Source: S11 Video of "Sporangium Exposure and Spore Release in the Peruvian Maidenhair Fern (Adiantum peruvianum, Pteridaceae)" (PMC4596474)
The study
The authors use microscopy, time-lapse and high-speed filming to study how spores are liberated in a cultivated fern. Its sporangia (spore capsules, a few 100 µm long) have a stalk and a ring of specialised cells, the annulus, which deforms as it loses water. A drying sporangium splits into an apical cup, moved by the annulus, and a basal cup next to the stalk.

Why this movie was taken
It is one of the high-speed recordings of sporangium and spore motion. A single sporangium was removed from the plant, gripped at its stalk with tweezers and set vertically in its natural orientation. At the start the annulus is tensioned and the apical cup points left and backwards. Single greyscale panel, transmitted-type view with dark objects on a lighter background, no stain or fluorescent marker. Recorded at 100,000 frames per second (10 µs per frame if no frames were dropped; 201 frames), at 22-25 °C and 50-60% relative humidity. No clock or scale bar is visible.

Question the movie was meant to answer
How do the sporangium and any spores move over time, and in what directions and spatial pattern?

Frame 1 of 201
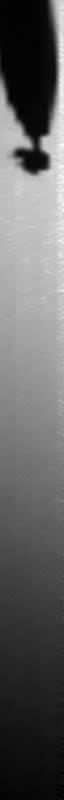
This fern sporangium is a water-powered catapult, now cocked and still loaded with stored elastic energy. Its annulus is a row of cells with thickened inner and radial walls and a thin outer wall. In leptosporangiate ferns generally, evaporation through the outer wall shrinks each cell's water volume; because the water clings to the walls and to itself, it pulls the thin walls inward and draws the radial walls together. The annulus then straightens and bends backward, tearing the capsule open and carrying the apical cup, usually with most spores, away from the basal cup. When tension exceeds what the water can bear, vapour bubbles form, neighbouring cells cavitate almost together, and the annulus springs back, throwing spores forward.

Here the tweezers hold the stalk, and the capsule hangs below with a projection reaching to the left, consistent with the apical cup being bent back by a tensioned annulus. No free spores are visible beneath it, so release has not begun in this view. The silhouette hides individual annulus cells and any spores inside, so the load cannot be counted. At 10 µs per frame, the recording should test how fast the cup returns, when spores leave it, and which way they fly.

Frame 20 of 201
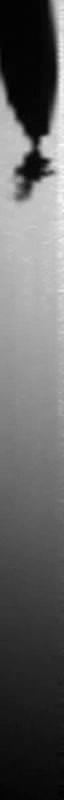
The annulus has fired. The sporangium holds its cocked shape through frame 16, then the apical cup swings down from its bent-back position, turning by roughly 25 degrees in the first 10 µs and about 45 degrees by frame 18. By frame 20 the old projection is gone and a ragged mass reaches obliquely below the capsule, still on the side where the cup started.

A return that begins and goes this far within about 40 µs is far too fast for water re-entering the cells. It fits cavitation, in which vapour bubbles abruptly release the tension and the bent walls spring back. The bubbles themselves cannot be seen.

The throw also kicks the rest of the sporangium. The basal cup recoils on its stalk toward the cup's starting side, by about a quarter of a capsule length already. The new projections on its opposite flank are probably spores that were lying in the basal cup and are left behind as it jerks away; displaced wall could look the same. The mass below is probably the cup with its first spores emerging. It advances roughly a capsule length in 30 µs, implying several metres per second if the capsule is a few hundred micrometres long.

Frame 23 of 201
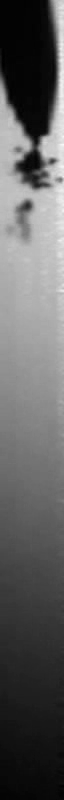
The sporangium has now let go of its first spores. The mass that was reaching below the capsule is completely separate by frame 21 and then pulls apart into several clumps, so it was mostly ejected spores rather than the cup itself, as I had left open. The leading, fainter spores cover nearly half a capsule length per frame while the dark trailing clump covers about a quarter. For a capsule a few hundred micrometres long, that is very roughly 5 to 10 m/s or somewhat more, as seen in projection.

A slower group is breaking up beneath and to the right of the capsule, opposite the cup's starting side, and a small body appears near the stalk on the left. The slower group grew out of the projections on the basal cup's flank, while that cup recoiled about a third of a capsule length the other way. These spores were therefore probably shaken out of the basal cup by recoil, whereas the fast ones were thrown by the apical cup. In another recording from this study, spores likewise spill slowly out of the basal cup on the side away from the throw. Recoil may also explain the stray one. The apical cup's own outline is hidden among the spores.

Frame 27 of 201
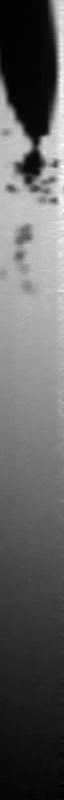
The sporangium's fast throw is over, and those spores are now coasting at the speeds they were given. The downward stream stretches into a loose line because its leading spores still cover nearly half a capsule length per frame and the trailing clump about a quarter, with no obvious slowing. Over 40 µs, gravity is negligible and air drag on bodies this small should still be slight, so the spacing mainly records differences in launch speed. Position in the cup, or spores pushing on one another, probably explain the spread.

The emptying basal cup reaches the end of its recoil near frame 25, about a third of a capsule length from rest, and its bent stalk has begun to push it back. The slower group separates into individual spores, many drifting down and to the right, but at least one heads down and left. The stray near the stalk moves up and left. This fan fits spores shaken loose by a jerking sporangium better than one aimed throw, though collisions probably scatter some. One body at the right barely moves, so it may be a slow spore or attached wall. A dark mass still attached below and to the left probably contains the apical cup, whose outline cannot be distinguished.

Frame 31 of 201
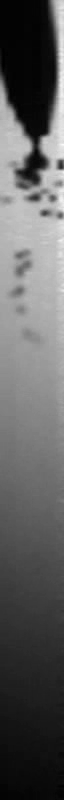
The sporangium is swinging back through its rest position on the stalk and still shedding material. As the basal cup returns, about halfway by now, a dark mass bulges down and left from the capsule, and small bodies begin to separate along its lower edge. This could be a slower spore batch spilling from the apical cup, or the cup itself swinging with spores attached; the silhouette does not decide.

The downward spores keep nearly constant speeds: the leader covers nearly half a capsule length per frame and the hindmost about half that, with spores between them moving at intermediate speeds. Traced back to the capsule, their paths converge near frames 17-18, suggesting almost simultaneous launch at different speeds. Spores probably gained different shares of the annulus's energy through their position in the cup or contact with neighbours.

The slower spores continue down and right at roughly a tenth of a capsule length per frame. The nearly still body at the right also creeps outward, favouring a slow spore over attached wall.

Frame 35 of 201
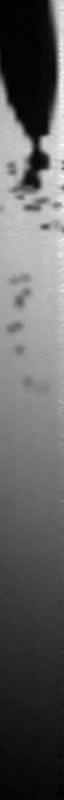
The sporangium is probably still swinging its apical cup, which now seems to account for much of the dark mass I could not identify. That mass stays joined to the capsule while it narrows and turns from down-left to nearly straight down, as a hinged cup would, although clinging spores still blur its outline. Part of the swing belongs to the whole sporangium, because the basal cup has come almost back to rest position in the same frames. Tens of microseconds remain too short for water uptake, so the springy stalk and annulus wall, with the cup's own inertia, are the likely drivers.

Spores come free along the mass's lower edge, and two small bodies now stand clear on its left, hardly moving. They were probably left behind as the mass swung away, rather than thrown.

Free spores keep coasting. The downward leader still covers nearly half a capsule length per frame without obvious slowing, and the hindmost clump, at about half that speed, separates into two. The slower group also loosens; one member falls almost straight down, so its fan is broader than "down and right". Others leave the view on both sides, so the visible pattern underrepresents sideways dispersal.

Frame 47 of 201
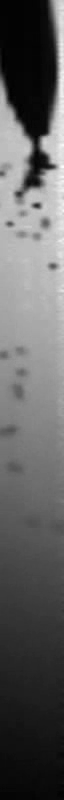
The sporangium is ringing like a plucked spring. The basal cup swings back to its rest position and slightly past it near frame 40, and the apical cup reaches its lowest, most vertical position at the same time; both then reverse and swing together toward the cup's starting side. Stored elastic energy left over from the throw, held in the bent stalk and annulus wall, explains such a rebound without any new water movement.

The reversals shake spores loose. One dark spore leaves the lower edge near frame 41, at the turning point, at about a seventh of the leader's speed. As the cup swings back, a narrow oblique arm draws out from its lower tip with a dark body at the end, which may be clinging spores rather than wall and has not clearly detached. On the opposite flank a thin projection emerges from about frame 44, just as the basal cup moves the other way; a spore chain left behind or torn wall turning into view would both fit.

The downward leaders lose only about 3% of their speed and stay about twice as fast as the hindmost, so drag remains slight over 120 µs. The two bodies I called nearly still do drift left, slowly, so they were nudged outward rather than simply left behind.

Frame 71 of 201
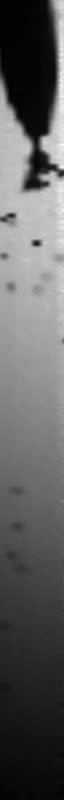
The sporangium goes on ringing with shrinking amplitude. Both cups swing back toward the cup's starting side until about frame 53, the basal cup then about half as far from rest as in the first recoil, move outward again to a turning point near frame 66, and are returning by frame 71. A full cycle therefore takes about 0.25 ms, a free vibration near 4 kHz, and no second rapid throw occurs.

The sporangium now gapes on the side opposite the cup's starting position, with the basal cup above and, tentatively, the apical cup below. An upper projection lengthens outward from the basal cup and droops, and a second forms on the lower cup. They may be torn lips, or spores trailing out of the cups as these are shaken.

The body at the arm's tip comes free by frame 51, in a cluster of about three probable spores, so the "arm" was at least partly clinging spores, released while the cup swung back. They drift down-left together at about a tenth of the leader's speed. They may adhere weakly, or simply have left at similar speeds.

The downward stream still fans out by launch speed. Its members seem to slow by about 5% over 240 µs, near the limit of measurement but plausible for air drag. The leader fades into the dim lower field; that need not mean it stopped.

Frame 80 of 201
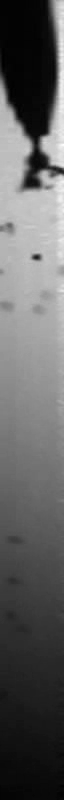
The sporangium completes another, smaller swing, while its fast spores are measurably losing launch speed to air drag. Both cups move back toward the cup's starting side, turn near frames 77-78 and start outward again; the basal cup's excursion is now less than a tenth of a capsule length, so friction in the tissue and air is quickly using up the leftover elastic energy. The upper projection at the gape changes from a jagged, drooping shape into a smoother outward arch, whereas the lower one shortens and leaves one or two specks by frames 79-80. The arch may be a strip of wall or a chain of spores; the specks suggest that part of my supposed lower lip was clinging spores or wall fragments.

Each downward spore keeps its rank. Assuming launch near frame 17, each now travels roughly 7% below its average speed so far, strengthening the earlier hint of drag. Such gradual slowing is plausible for dense bodies a few tens of micrometres wide.

The dark slow spore falls almost straight down at a steady rate, about a fifth of the fastest visible spore's speed. The drifting cluster blurs while keeping its spacing, probably through motion in depth, which this view cannot measure.

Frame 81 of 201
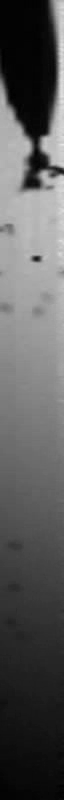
The sporangium moves only imperceptibly in these 10 µs, carried by its dying vibration, which has just turned outward again. The outward arch and the lower speck keep their shape, and no new spore clearly leaves. This motion is very slow compared with the initial throw, which reshaped the capsule within a few frames, so the annulus is no longer noticeably powering dispersal.

The freed spores simply keep moving on momentum. Those in the downward stream advance together by a small, similar step, while the dark spore beneath the capsule moves only about a fifth to a quarter as far. This preserves the spread of speeds set at launch, but a single frame is too short to test the drag I inferred. The dark spore stays compact while others are faint and blurred, probably because it lies closer to the focal plane, so its darkness says nothing about its size or load.

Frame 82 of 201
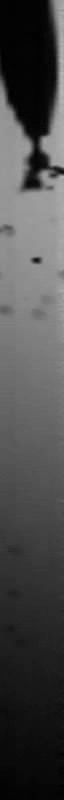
The sporangium again changes too little to see over these 10 µs, although it is partway through a small outward swing of its fading vibration. The outward arch and lower speck stay put and no new spore leaves; no further throw from the annulus is visible.

The spores carry on by inertia. Those in the downward stream each advance by a similar step, perhaps slightly larger in the leaders, as expected if they are still spreading by launch speed. The dark spore below the capsule drops only about a third as far or less, and the faint body well to its left barely shifts. Gravity would add only about 0.1 mm per second in this time, so these unequal steps still reflect unequal launches rather than falling. The whole field dims together, so the fainter spores have not changed, and one interval cannot test the drag estimate.

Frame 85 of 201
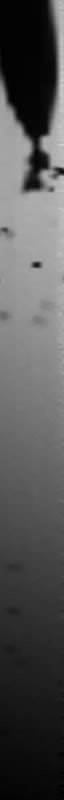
The sporangium is swinging outward again in its fading vibration: over these 30 µs the apical cup sinks and shifts outward by roughly a fifteenth of a capsule length, the basal cup by less. The gape changes with it. The dark part of the upper arch shifts outward in every frame, farther than the capsule itself, and a lighter gap opens between it and the capsule, while the lower speck barely moves. Spores peeling away, alone or on a wall fragment, would explain this better than a stationary wall strip; whether a thin connection remains is unclear. Nothing suggests a second annulus throw.

The freed spores still coast at unequal launch speeds. In the downward stream, the leading members advance slightly farther than the hindmost, so the stream keeps stretching. The dark spore falls steadily at about a quarter of their speed, and the blurred pair below it about a third faster than it does. Thirty microseconds is too short to test drag further.

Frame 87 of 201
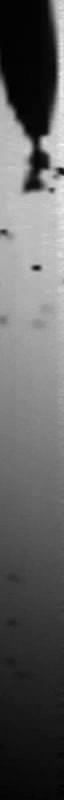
The sporangium is nearing the outward turning point of another weak swing, so the apical cup still shifts outward slightly in each frame. At its gape the dark end of the upper arch keeps moving away from the capsule and is now being cut off by the edge of the view. It moves outward faster than the cups do, with no sign of slowing or swinging back with them. That favours spores or a torn wall fragment drifting free over a hinged strip of wall, though a thin link could be lost in the blur. The speck on the lower side hardly moves and may still be attached.

The freed spores coast unchanged. The lower members of the downward stream still advance slightly farther per frame than the hindmost, and the dark spore falls at about a quarter of their speed. The blurred pair moves about a third faster than that spore, so the launch differences persist.

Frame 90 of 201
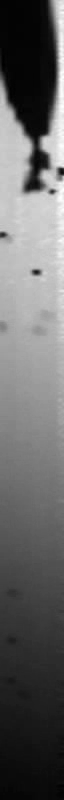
The sporangium reaches the outward limit of its third visible swing at about frames 89-90, two vibration periods after the first such limit near frame 41. The swing is much smaller than the first recoil, so the energy of the throw is nearly spent and no new annulus movement adds to it.

Loose material at the gape also changes. The dark body beyond it continues to pass out of view, and its paler inner part follows. The lower speck, which I thought might still be attached, sinks very slightly and stands out more clearly. It is about the size of the free spores, so it may be a spore just working free, although the shift is near the limit of measurement.

The freed spores still travel on launch momentum. In the downward stream, the lowest visible spores move about a quarter faster than the hindmost, so spacing keeps growing. The dark spore falls straight at about a quarter of the stream's speed, without visible slowing in so short a time, and the blurred pair about a third faster than it. The slow body at the left also creeps downward, probably a weakly launched spore.

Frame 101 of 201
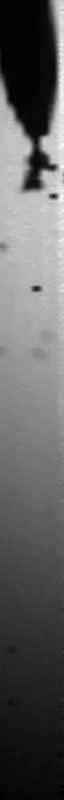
The sporangium swings inward once more, reaching its limit near frames 101-103, now with the basal cup moving only a few per cent of a capsule length. During this inward swing a short arm, with a slightly swollen tip by frame 101, extends outward from the basal cup above the gap. As with the earlier projection, material seems to be left behind as the cup moves the other way. It is probably a late spore being carried out, or torn wall; it remains attached. Its gradual motion is no second annulus throw.

The material beyond the gape leaves the view as at least two separate bodies, supporting free spores or fragments over a hinged strip. The lower speck now sinks steadily, so it has detached, at a little under a third of the dark spore's speed.

The downward spores keep spreading. Assuming the same launch time, each now travels roughly 8-10% below its average speed so far, consistent with continuing drag. The blurred pair falls about a third faster than the dark spore.

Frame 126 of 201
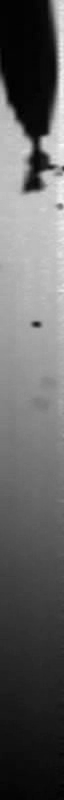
The sporangium is still losing loosely held material from its gape, about 1 ms after the throw. The arm I described breaks up: its swollen tip lengthens from frame 113 and by frame 118 resolves into at least two paler bodies moving outward. That favours late spores over a single strip of swinging wall. A thin spike still attached to the capsule, clearer by frames 122-126, is probably torn wall, or material still clinging to it. The capsule itself completes one more faint cycle, outward near frame 114 and inward near 125, while the apical cup's average position has crept slowly downward and outward since the vibration began to fade. The annulus makes no second throw.

The detached lower speck drifts outward as well as down, fading as it turns or leaves focus. The dark spore falls straight, roughly 1 to 1.5 m/s for a capsule of 200-300 µm, and is about 5% slower than in the preceding 200 µs, as air drag should make it. The blurred pair falls about a third faster and slowly separates. The last visible fast spores fade into the dim lower field by frame 118, still moving.

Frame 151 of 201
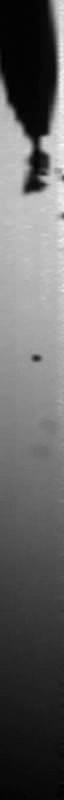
The sporangium sheds one more loosely held body from its gape, about 1.3 ms after the throw. The spike I thought was probably torn wall thins near its base, and by frame 143 its tip is a separate body, which then moves outward and pales. It was therefore at least partly a clinging spore or wall scrap. Where it left, the capsule edge shows a ragged notch, and the lip below protrudes slightly farther by frames 147-151, probably more material working free or torn wall. The vibration is now almost gone, so shaking can hardly be driving this release; the bodies are probably coasting outward on earlier momentum. Beneath the fading vibration the apical cup keeps creeping slowly downward, without a second throw.

A body shed earlier and the lower speck both drift slowly outward and down toward the edge of the view. The speck has darkened again, so its earlier fading was probably turning or defocus.

The dark spore falls about 4% more slowly than in the previous 250 µs, consistent with drag, and about three and a half times as fast as the speck. The blurred pair descends roughly 25-35% faster than the dark spore and keeps separating, so unequal launch speeds still set their spacing.

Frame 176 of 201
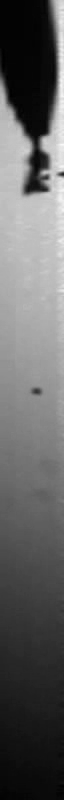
The sporangium is now only creeping, about 1.6 ms after the throw. Its vibration has practically died out, and the apical cup drifts steadily downward and toward the gape by a few per cent of a capsule length in this interval. This is probably the start of the slow second step of annulus relaxation, which slower recordings from this study show as a gradual curling of the apical cup back toward the basal one.

At the gape a stubby tongue beneath the basal cup separates from it along a widening pale slit and sinks, staying attached at its base. The lower lip's tip sinks at a similar pace, roughly a sixth of the dark spore's speed, which is faster than the cup creeps. They may be parts of torn wall, or retained spores working loose. Neither movement resembles another annulus throw.

The body last shed from the spike darkens and lengthens while its inner end hardly moves. It may be two adhering spores or a wall scrap turning. Its neighbour and the lower speck leave the view.

The dark spore is another 3% slower, and the blurred pair falls about 20-30% faster than it.

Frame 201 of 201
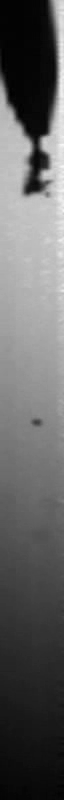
The sporangium loses another loosely held body from its gape, about 1.8 ms after the throw. The lower lip's tip rounds up, its link to the capsule thins through frame 193, and by frame 197 it is separate, then pales. It sinks at about a sixth of the dark spore's speed before and after separating, with no kick, so the annulus did not throw it. It was probably a spore or wall scrap already drifting while its outline overlapped the capsule. The tongue sinks at a similar pace, still joined in silhouette, and ends as an outward point, perhaps a turning wall scrap. The apical cup itself continues its slow creep downward and toward the gape, free of visible vibration, as expected if the annulus has begun its slow closing.

The dark spore is about 5% slower than in the previous 250 µs, a steady loss to drag, and the blurred pair falls about 25-30% faster than it. Overall, this recording shows one main throw that sends a fast stream mostly downward and leaves the sporangium ringing on its stalk for about a millisecond, with slow, scattered shedding, much of it from the opposite side. A second throw does not occur in view.

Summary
The sporangium is a water-powered catapult. In ferns generally, drying annulus cells store elastic energy until cavitation releases the tension (PMC4959704). Here the cocked capsule holds still through frame 16 (0.15 ms). The apical cup then swings about 45 degrees in 20 µs, and by frame 21 (0.20 ms) a spore mass has separated. This fits elastic recoil after cavitation, although neither bubbles nor annulus cells are visible.

The throw kicks the basal cup about a third of a capsule length the opposite way (frame 25). The whole sporangium then rings on its stalk with a period of about 0.25 ms (near 4 kHz), almost dying out within about 1.2 ms. Late bodies, mostly spore-sized, come off slowly until frame 197 (1.96 ms). No second throw occurs. Beneath the fading vibration the apical cup creeps downward and toward the gape, by roughly a sixth of a capsule length after 0.8 ms, probably the start of the annulus's slow closing.

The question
This movie answers it partly. One swift swing, starting from left and back, launches spores mainly downward; by frame 35 they form a loose line leaning slightly left. Slower spores spread down, right and left (frames 21-35), many apparently from the recoiling basal cup. Stragglers leave mostly on the right (frames 81-201).

Leaders cover nearly half a capsule length, or about two spore widths, per frame. With spores 35-50 µm wide, as in other Adiantum species (PMC7186895), that is about 7-10 m/s, above the mean of 2.4 and peak of 5.0 m/s reported for this species (PMC4959704); without a scale bar the difference cannot be settled. The dark straggler moves at about 1 m/s. The narrow view loses sideways spores, and one projection cannot measure depth.

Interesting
1. Ringing may help empty the sporangium. The slow right-hand group appears as the basal cup first recoils, the dark spore leaves at the next turning point (frame 41), and later projections emerge during return swings (about frames 44-53 and 94-101). Bodies freed after frame 140, when ringing is nearly gone, do not fit. I am confident in the vibration, moderately in its role. Filming sporangia with immobilised basal cups would test it.

2. Spores in the fast stream share an apparent launch time near frames 17-18 but differ about twofold in speed. Position in the cup or collisions may divide the energy unequally. I am moderately confident in the pattern, less in the cause. Two synchronised cameras and known spore loads could test it.

3. Air drag slows every measured spore. Fast ones fall 8-10% below their average speed by frame 101, and the dark spore loses about 19% between its first and last quarter-millisecond in clear view (frames 52-80 and 176-201), about what drag should cost a body roughly 50 µm wide. Motion in depth could contribute. Calibrated tracking at reduced pressure would test it.

